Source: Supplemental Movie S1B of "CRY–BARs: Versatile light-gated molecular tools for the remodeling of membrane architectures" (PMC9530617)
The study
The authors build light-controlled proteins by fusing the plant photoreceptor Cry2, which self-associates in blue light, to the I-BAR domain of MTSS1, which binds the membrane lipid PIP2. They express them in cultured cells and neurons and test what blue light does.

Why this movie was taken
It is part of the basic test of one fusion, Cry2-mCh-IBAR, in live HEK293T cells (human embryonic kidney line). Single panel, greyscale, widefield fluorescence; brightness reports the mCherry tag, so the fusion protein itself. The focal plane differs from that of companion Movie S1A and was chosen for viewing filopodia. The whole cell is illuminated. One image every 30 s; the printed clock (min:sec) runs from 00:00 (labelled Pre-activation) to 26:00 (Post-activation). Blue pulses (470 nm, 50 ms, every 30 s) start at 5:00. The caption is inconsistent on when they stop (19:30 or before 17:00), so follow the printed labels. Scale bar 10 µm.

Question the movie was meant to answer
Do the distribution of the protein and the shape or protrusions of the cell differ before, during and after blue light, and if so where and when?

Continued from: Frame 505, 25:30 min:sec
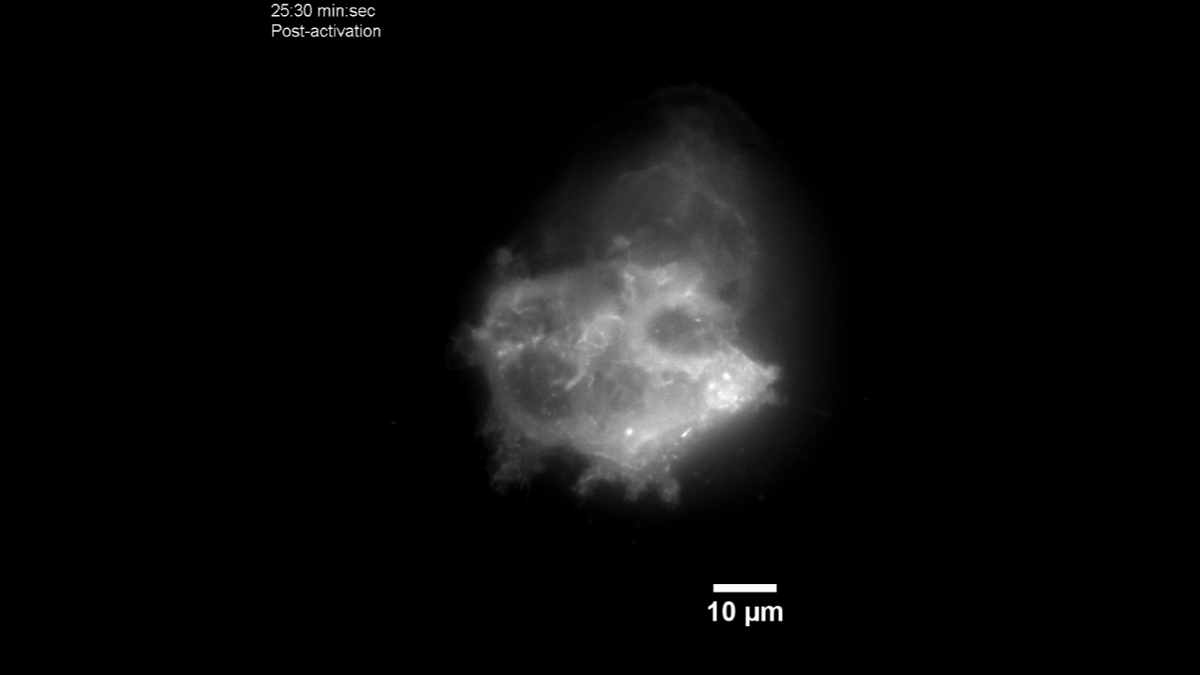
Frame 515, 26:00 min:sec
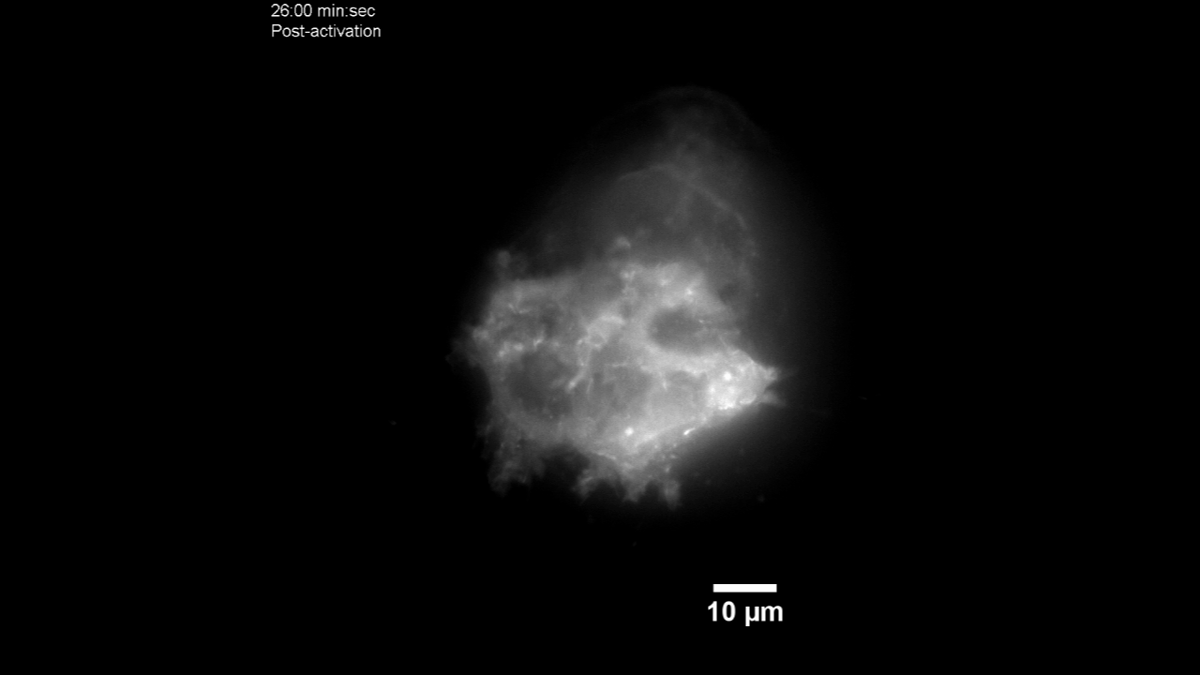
Some minutes into darkness, at least six and a half by the printed label, the cells have not settled: Cry2-mCh-IBAR still marks restless surface threads, while a few compact clusters outlast the pulses. The loop between the left and central lobes shrinks within 30 s to a small, blurred ring, although the thread below it persists and short spikes stand out nearby. The thread-like form is therefore dynamic, as in the dark state before activation, probably through unlabelled actin and membrane tension. Slight overall softening suggests that focus contributes.

The spot left from the lower tangle remains, as does one of the two brightest spots in the right-hand mass; its neighbour dims. These may be slowly dissociating oligomers or internalized membrane. The ruffled lower lobes persist, so the cells still maintain active margins, although the lower left skirt has regained only about half of the fusion signal it had at 05:30.

Over the movie, light-associated clustering and margin retraction with partial reversal remain the best reading, while strong cytoplasmic haze throughout gives no evidence of wholesale recruitment to membrane. One field with shifting focus cannot prove either.

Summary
Cry2-mCh-IBAR joins a light-driven self-association switch to a domain that, in other work, binds PIP2 and favours outward membrane curvature. Before light (00:00–05:00), a group of HEK cells already carries the fusion in a cytoplasmic haze and on restless, filopodia-like spikes. At 05:30, labelled as blue light, spikes are still smooth; the sudden change of outline there probably reflects an unrecorded pause. From 06:00 they bead, and by 08:30 puncta and short, kinked segments replace many of them. Over the same minutes the thin margins retract: the lower left skirt loses about 60% of its signal by 08:30 and reaches a minimum near 15:30. Clusters also form over nucleus-sized ovals, and a branched rod in the lower tangle beads into blobs from 16:00. Cry2 oligomerization probably gathers I-BAR domains into avid membrane patches while protrusions retract. From about 16:30 puncta over one oval decline, a margin fringe regrows, and threads reappear by 25:30, fitting Cry2 dissociation, whose half-life is about 5.5 min in other work (PMC8203837). Some clusters persist at 26:00. Oligomer state, PIP2 and actin were not measured.

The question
Yes for distribution and shape, with a caveat on timing. Before light, spikes and filaments dominate (00:00–05:30); during light, puncta and thick aggregates replace many of them at the margins, lower tangle and over the ovals, and thin margins draw in (06:00–15:30). Afterwards, puncta decline, margins spread and threads return, though not in the original places. The printed label keeps blue light on until 19:30, but the whole field dims by about 4% at 06:00 and brightens by about 2% at 16:00, steps that companion movies show when pulses start and stop. Pulses therefore probably ended near 16:00, in line with the caption's "before 17:00", and recovery then follows light-off rather than preceding it. The movie shows no burst of new filopodia, and strong haze gives no evidence of wholesale recruitment. Focal drift is unlikely to explain the retraction, since spots beyond the cells stay sharp through it, but may add to the late threads. Companion movies show clustering with partial reversal in other cells, and a related fusion carrying WH2 does not cluster under blue light. This field alone, without a Cry2-only, I-BAR-mutant or unilluminated control, cannot establish the cause.

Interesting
1. The cells lose thin marginal membrane during illumination, then regrow a fringe from about 17:30 that becomes ruffled lobes. Clustering might sequester PIP2, strip protrusions of actin or alter Rac signalling; the MTSS1 I-BAR region can activate Rac1 in other work (PMC3313965). Confidence is high for the shape change, low for the cause. Test with PIP2, actin and Rac reporters, z-stacks and a lipid-binding mutant.

2. Some clusters outlast the labelled pulses by over six minutes, notably in the right-hand mass and near the lower edge. They may be slowly dissociating oligomers or internalized membrane. Persistence is fairly certain, identity is not. Test with longer dark recovery, FRAP and membrane or endosome markers.

3. Small spots beyond the lower right margin, present from 00:00, stay in place through illumination, apparently separate from the cell bodies; one of the two brightest is lost between 22:30 and 23:30. They might be adhered protrusion tips, retraction remnants or shed vesicles; in other work MTSS1 promotes vesicle release from filopodia (PMC11615175). Confidence is low, and their presence before light argues against a light-specific origin. Test with a membrane dye, TIRF and vesicle collection.

